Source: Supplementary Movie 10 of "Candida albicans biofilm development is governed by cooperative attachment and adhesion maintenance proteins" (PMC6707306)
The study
The authors film the fungus Candida albicans in a flow chamber with a shear force of 0.8 dynes/cm2, close to that of saliva, and compare wild-type cells with strains lacking cell-wall proteins or regulators.

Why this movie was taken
It shows the Δywp1 strain, which lacks the secreted yeast cell-wall protein Ywp1. It is a single dark-field view of the coverslip surface with no fluorescent label; cells appear bright on black because they scatter light, and overall brightness is used as a measure of biomass. Medium (YPD) flows from right to left. For the first 2 h it carries cells (1×10^6 per ml) and images are 2 min apart; from 2 h on the inflowing medium is cell-free and images are 15 min apart, so the time step changes at 2 h. The slide is at 23 °C; the flask supplying the cells was warmed to 37 °C. The printed clock runs from 0.00 to 22.00 h. Scale bar 50 µm.

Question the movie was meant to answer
How do the number, arrangement and shape of Δywp1 cells on the surface change over time under flow?

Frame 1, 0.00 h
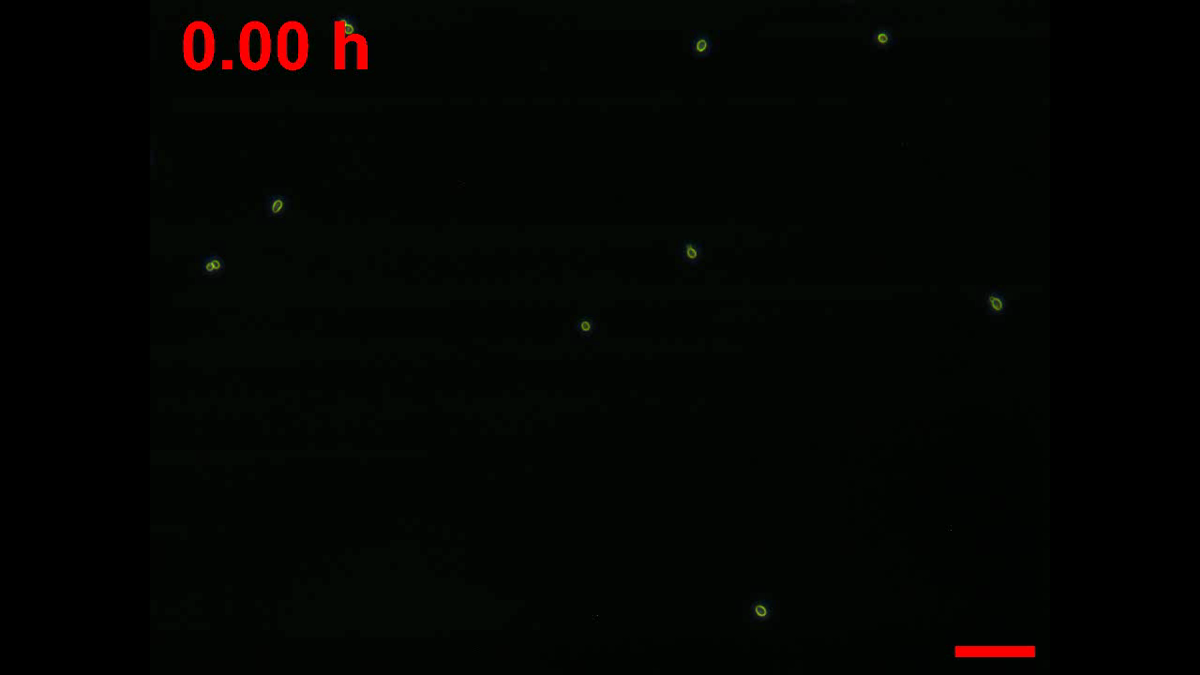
Candida albicans is starting to colonise the coverslip, with single yeast cells held on an otherwise bare surface. This fungus can grow as budding yeast or as filaments (pseudohyphae and hyphae). In other work, warmth near 37 °C, nutrients and surface contact favour filamentation, which brings in hypha-associated adhesins such as Als3 and Hwp1 that bind cells to surfaces and to one another. Ywp1 is mainly a yeast-form wall protein, and earlier studies describe it as anti-adhesive, so losing it might help yeast cells stick or stay put. The movie tests this against saliva-like shear: biomass on the glass reflects arrival and growth minus detachment. Until 2 h the flow delivers new cells; after that, gains must come mostly from growth or from cells shed upstream.

About nine cells lie far apart, with no clusters. They are round to oval, roughly 5–7 µm long, and none has a filament, so all are in the yeast form. One near the downstream side is a doublet, probably a mother with its bud, though two touching cells would look similar. Their sharp outlines suggest they are attached or barely moving, but one frame cannot show how firmly they hold.

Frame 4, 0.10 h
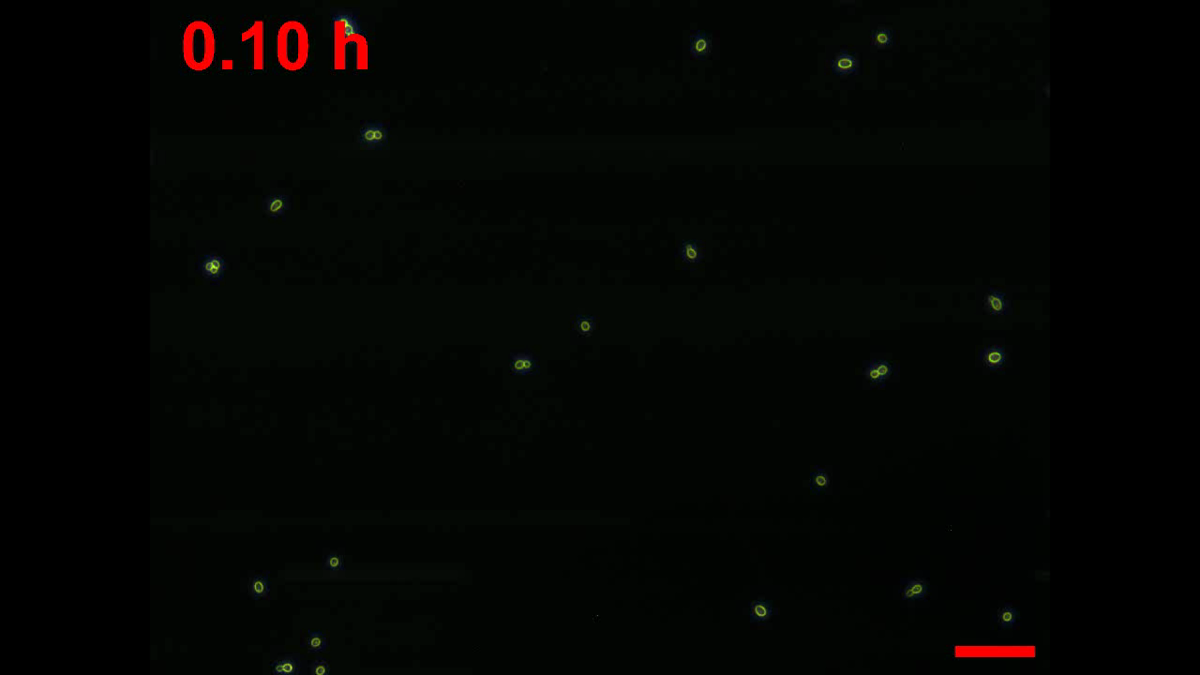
The surface is gaining yeast by capture from the flow: bodies attached to the glass, counting each doublet as one, rise from about nine to about 22 in six minutes, far too fast for division. Fresh cells land in every two-minute step, and faint streaks along the flow are probably suspended cells passing during the exposure. All nine original cells and every newcomer seen so far stay in place, so Δywp1 yeast resist this shear at least for minutes. Without wild type here, that firmness cannot be credited to the loss of Ywp1.

Several arrivals are doublets, probably mothers with buds that were already growing in the flask. The downstream doublet gains a third lobe within the first two minutes, probably because a drifting cell stuck to it, though a reoriented bud is possible. Otherwise cells land scattered on bare glass, and all remain round to oval without filaments, as expected this early.

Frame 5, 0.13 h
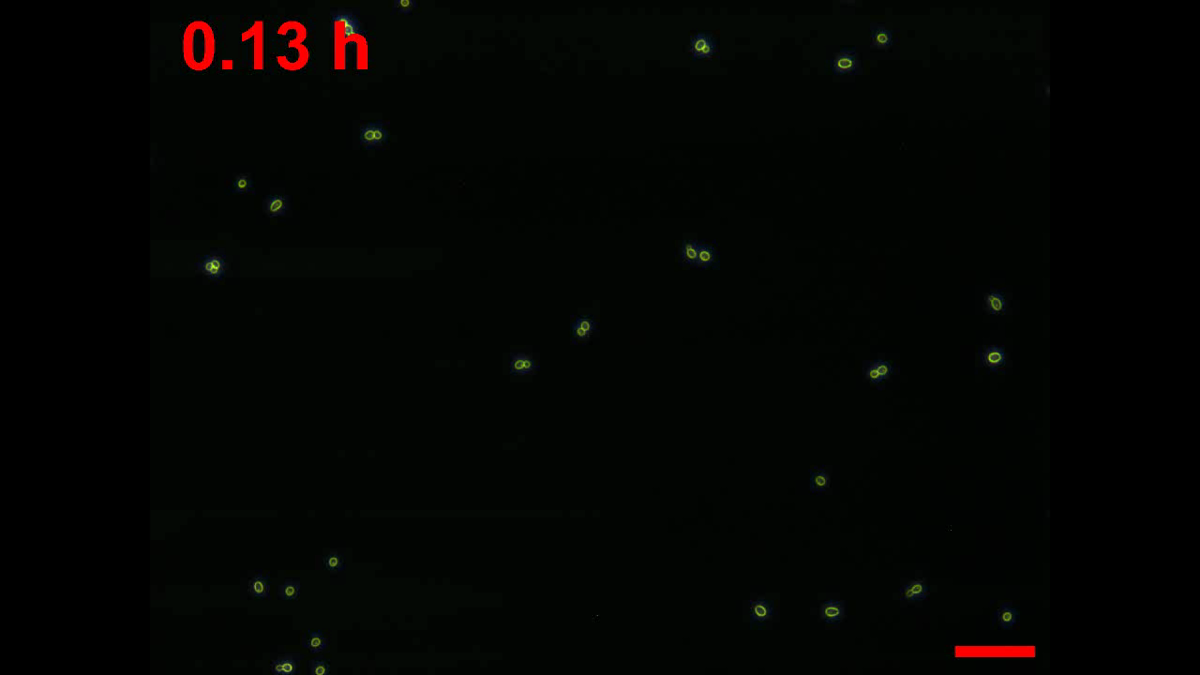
Yeast capture continues, and some arrivals now settle against cells already on the glass. In two minutes, attached bodies rise from about 22 to 26 or 27, with no evident losses. Four newcomers sit alone on bare glass, but one lies almost touching a mid-field cell on its upstream side, and a neighbouring single has become a doublet. That second lobe is nearly full size while the original cell holds its position, so it was probably captured, since budding is far too slow; a bud swinging into view is less likely. A third cell, near the upper edge, also now reads as a doublet, though it may already have carried a small bud.

Attached yeast cover well under 1% of the surface, so even two such contacts hint that cells catch one another, by wall adhesion or by slowing the local flow. The numbers are too small to exclude chance. All cells remain yeast-form.

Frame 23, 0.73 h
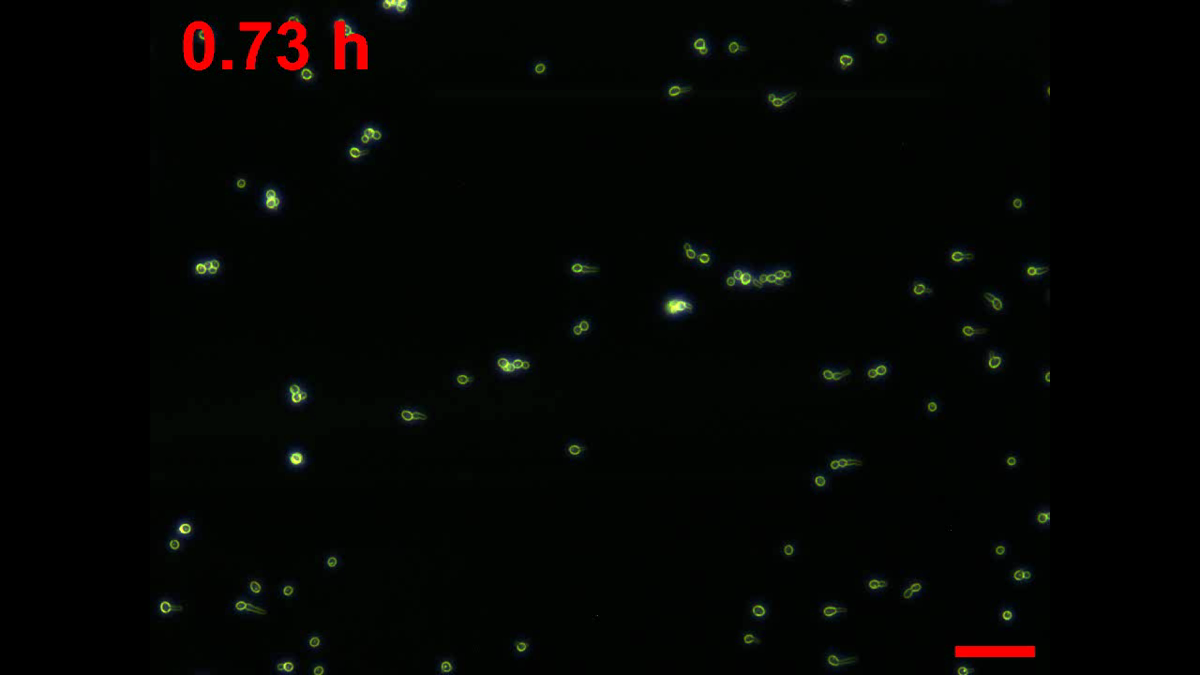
Δywp1 cells keep accumulating by capture, and the new arrivals include germ-tube-bearing cells as well as yeast. Separate attached bodies, counting each clump as one, rise from about 26 to 65–70, and virtually all the earlier settlers hold their places. Many newcomers carry a thin process soon after landing, whereas most original cells remain round or budded. Filamentation was therefore probably triggered in the 37 °C flask, although a few tubes seem to lengthen slightly on the cooler slide.

Most processes point upstream with the yeast body trailing. The tube probably sticks to the glass and the shear swings the body behind it, as expected if hyphal adhesins are concentrated on the tube; growth against the flow is a less likely cause of alignment seen so early.

Clusters also form, supporting the earlier hint of cell–cell capture: a mid-field doublet gains cells on its downstream side, and another pair becomes a dense clump late in the interval. A nearby chain appears within six minutes, possibly delivered as an aggregate.

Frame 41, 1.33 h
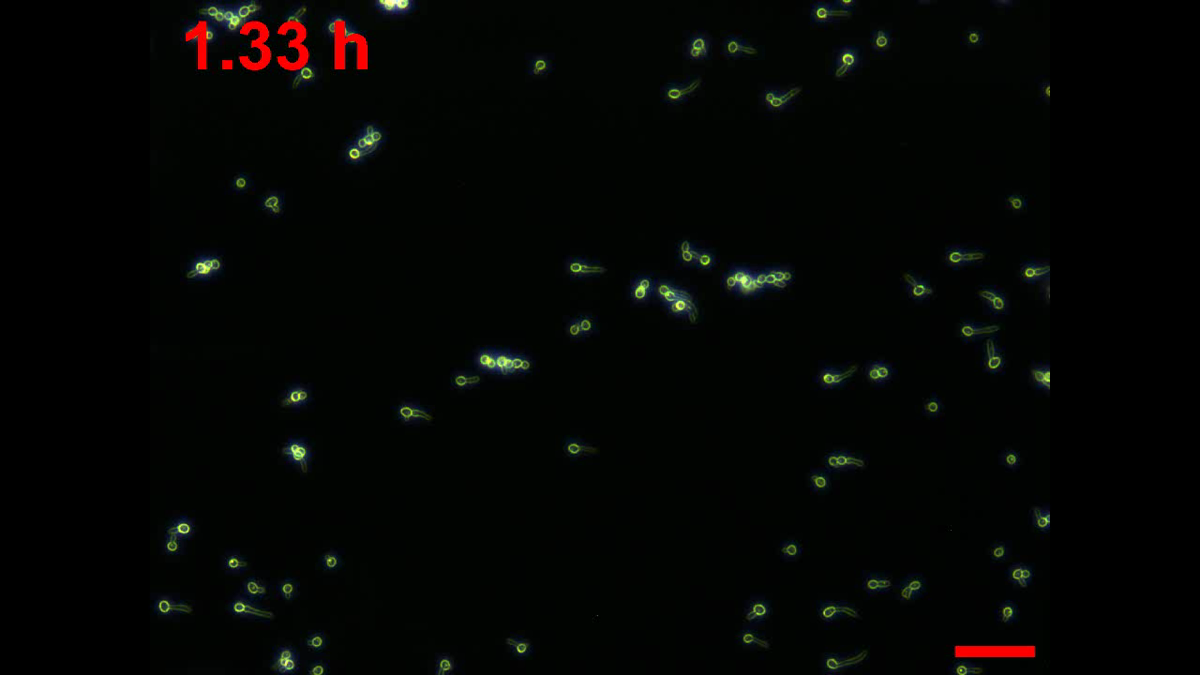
Filament growth now adds more than capture does: attached Δywp1 cells are extending germ tubes on the glass. Individual tubes lengthen by roughly 6–11 µm in 36 minutes (about 0.2–0.3 µm/min), and several yeast that were round or barely bumped now carry tubes. Polarised tip growth therefore continues on the cooler slide, probably as a programme started in the warm flask, though contact and medium may help. New tubes point across or even down the flow as well as upstream, so flow does not strictly dictate the growth direction; this fits the earlier view that upstream alignment came from attachment.

Capture slows to a few more bodies, plus a chain that lands at the upper edge on the downstream side, its sudden appearance suggesting delivery as an aggregate. Clumps also lose cells: two downstream clusters shed members while every separate body holds its place, so cell–cell bonds or raised positions seem weaker than contact with the glass. The glare of the mid-field clump came partly from cells held above the focal plane; it has since settled into distinct tube-bearing cells, with a doublet just downstream.

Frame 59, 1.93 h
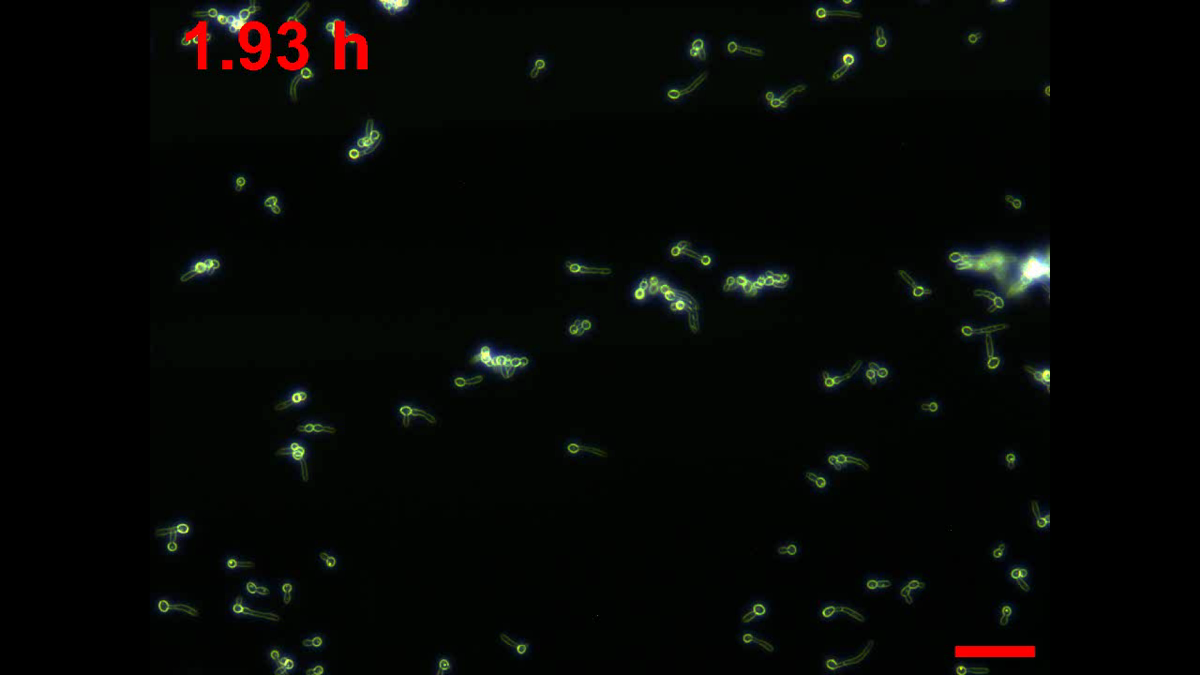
Δywp1 cells now gain biomass by two routes of similar weight: catching a large aggregate, which supplies about half of the added brightness but little more than a third of the added coverage, and extending germ tubes. At the upstream edge, a thick, out-of-focus mass builds around an already attached cell from about 1.43 h, then trails downstream to reach a tube-bearing cell by 1.73 h. That is far too fast for growth, so the mass was probably captured from the flow in stages, standing above the glass with only part anchored. Its glare makes brightness a poor guide to cell number here.

Smaller captures continue: a tube-bearing chain lands on bare glass downstream, and new cells bridge a mid-field doublet to its neighbouring cluster, supporting cell–cell adhesion. Single settlers hold firm.

Well-resolved tubes gain roughly 4–8 µm (about 0.1–0.2 µm/min), perhaps slower than before, as might be expected at 23 °C. Many remaining round yeast start projections, often pointing downstream, and some cells add a second one. Short ones could still be buds. Because these begin long after landing, warm-flask induction alone seems insufficient; surface or medium probably contributes.

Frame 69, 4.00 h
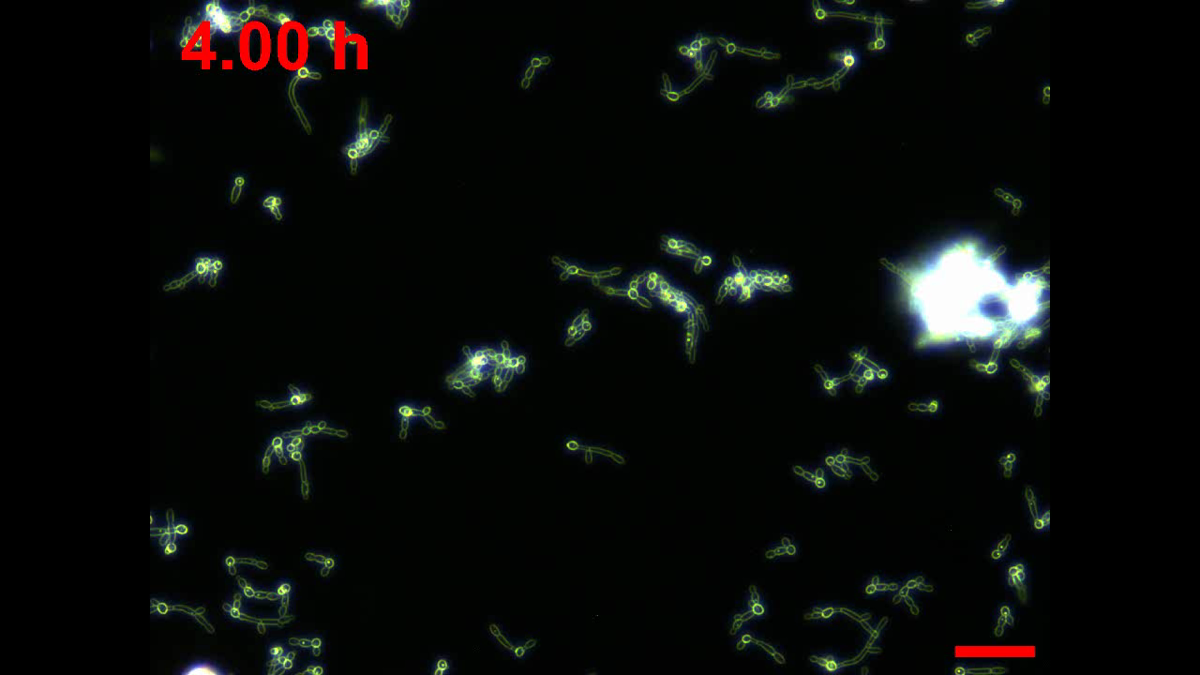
Δywp1 cells now expand mainly by growth in place, and their form is shifting. With cell-free inflow, little new lands on bare glass, and nearly all isolated settlers hold their positions. Well-resolved tubes lengthen by only about 10–20 µm in two hours (0.1–0.2 µm/min), but mother cells and tubes also put out side and end buds, often oval or elongated with constricted junctions. That looks more like pseudohyphal or yeast-like budding than continuous hyphal extension, probably because 23 °C no longer sustains the warm-flask programme, though no marker tests this. Growth bridges neighbours, so clusters thicken and gaps close from within.

Capture still contributes abruptly. By 2.75 h the trailing upstream mass has partly settled or shed, exposing tubes around a compact lump; then, between 3.75 and 4.00 h, a body about 60 µm across appears there. Growth cannot explain that jump, so an aggregate shed upstream was probably caught. Its saturated scatter will inflate apparent biomass.

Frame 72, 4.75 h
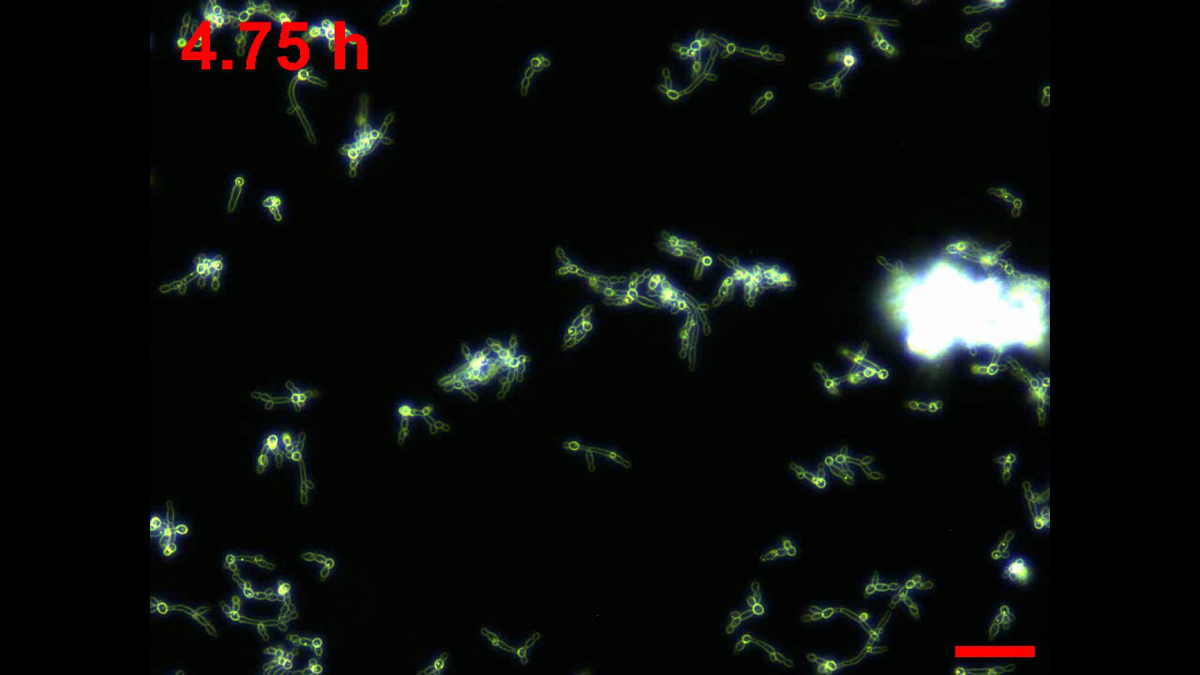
Δywp1 cells are still growing in place, but they now also lose whole multicellular pieces, so net biomass reflects two opposing processes. By 4.25 h a branched chain near the upper edge has lost its middle, leaving a small body downstream and the upstream segment in place. A downstream cluster also drops a long filament arm, and scattering lumps at two edges disappear. Drag rises with length and with lift off the glass, so shear probably broke weak cell–cell junctions or peeled off poorly anchored segments; regulated dispersal cannot be excluded. Most isolated bodies stay put.

Growth remains slow: clear tips advance about 4–6 µm in 45 min (roughly 0.1 µm/min), while oval buds appear at constricted junctions, supporting the pseudohyphal-like reading. A mid-field chain shifts slightly and closes its gap with the neighbouring cluster.

The large upstream aggregate closes its hole by 4.50 h and draws back from chains along one flank, more like shear reshaping, with possible added capture, than growth. A small body near the upstream edge becomes a raised clump by 4.25 h, probably by capturing cells.

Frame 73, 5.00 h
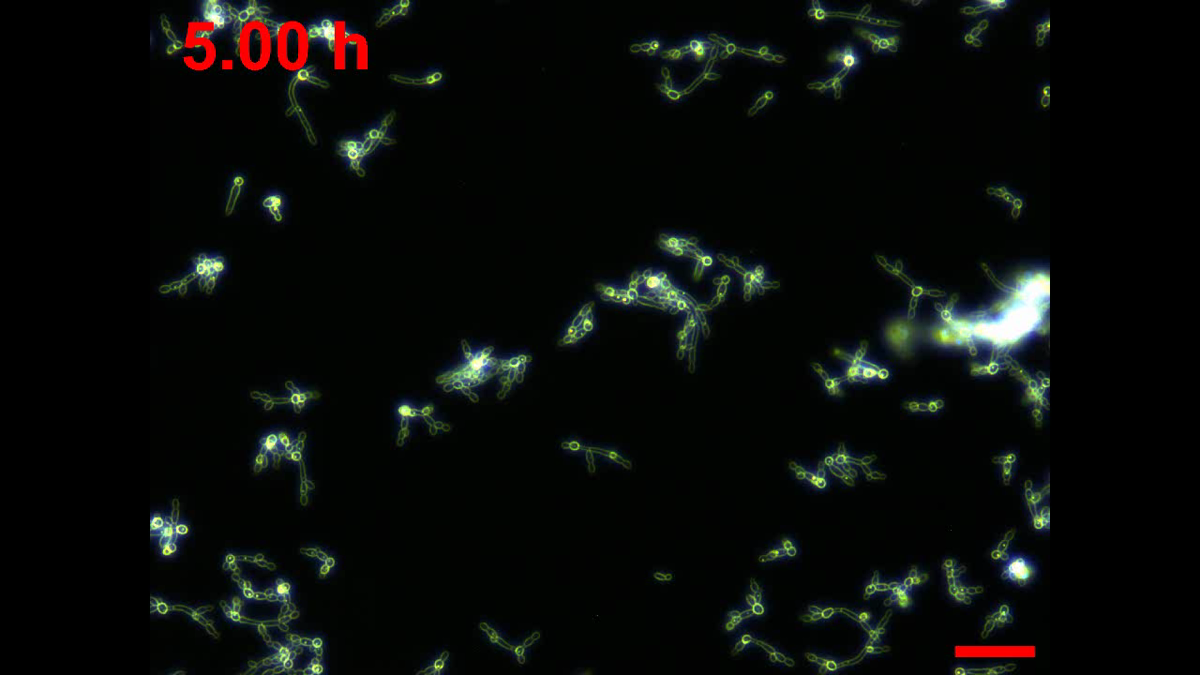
Δywp1 biomass drops locally as shear strips away multicellular material, while cells anchored to the glass mostly stay. Within 15 minutes the large upstream aggregate loses most of its bulk, leaving a narrower raised mass trailing downstream. Its loss uncovers a branched, budded cell whose tip already showed beside it, so the aggregate overlay an attached layer and was probably held by fewer or weaker bonds. Anchorage is not absolute, however: a sharply focused chain on its upper flank also goes.

Mid-field, one cluster thins to a few branched chains and its neighbour loses its downstream arm, extending the earlier pattern of piecewise shedding.

Some cells also resettle. Several short budded chains and a small doublet appear on formerly bare glass, too abruptly for growth. With cell-free inflow, they were probably shed upstream, although their sources are not visible. Thus late capture is not limited to existing clusters. Growth over this step is slight, so exchange of pieces dominates the change.

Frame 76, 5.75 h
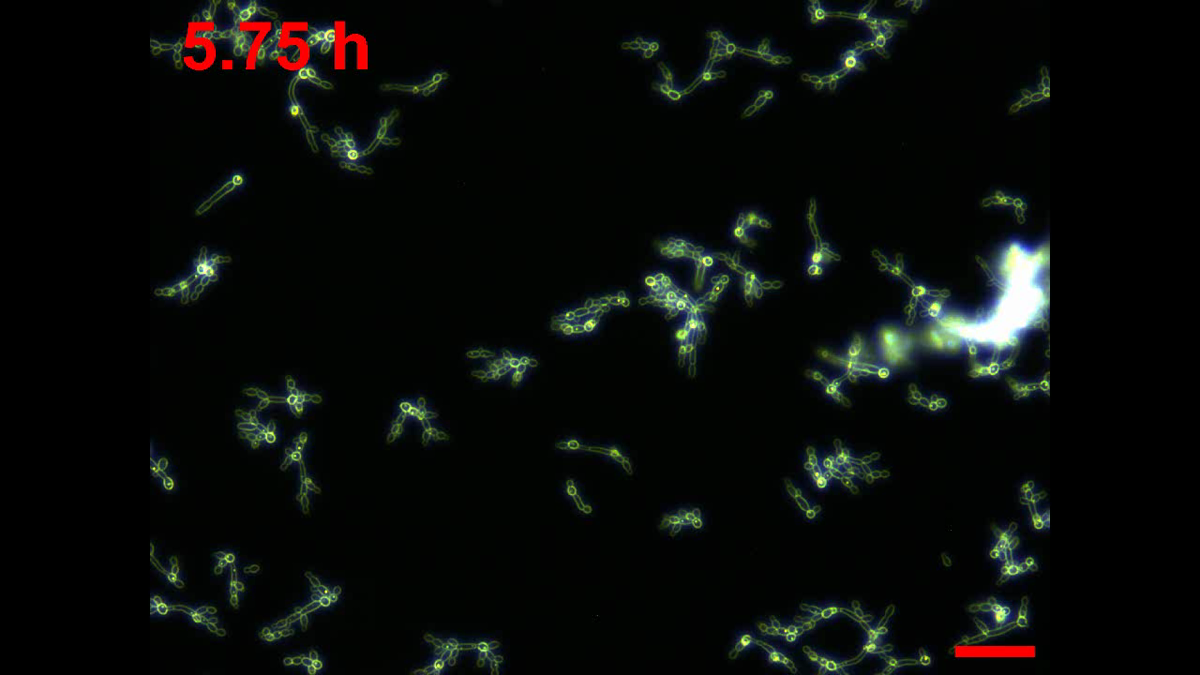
Δywp1 cells undergo a sudden turnover between 5.25 and 5.50 h, with little exchange on either side. Within that step, at least eight separate bodies leave, the downstream lower cluster loses much of its mass, and bright raised cells vanish from several clumps, leaving mostly flat, branched chains. Such near-synchronous loss suggests a brief flow disturbance or passing debris more than gradual ageing or regulated dispersal, though none of these is tested. Because several lost bodies were isolated chains, settlers that held firmly through seeding are not permanently anchored.

Pieces also reattach: several budded chains appear on bare glass by 5.50 h, and another lands above the mid-field cluster by 5.75 h, probably shed upstream. An isolated germ-tube cell keeps its yeast body in place while its tube swings downstream. The tube goes from about 22 to 34 µm over the interval; part of the 6 µm jump during the swing may be a tilted tube lying flatter, but it also gains 2–4 µm in the steps before and after, so its tip is growing. The large aggregate persists and bulks up near the upstream edge, by capture or reshaping. Surviving chains still carry oval buds at constricted junctions, consistent with pseudohyphal-like growth.

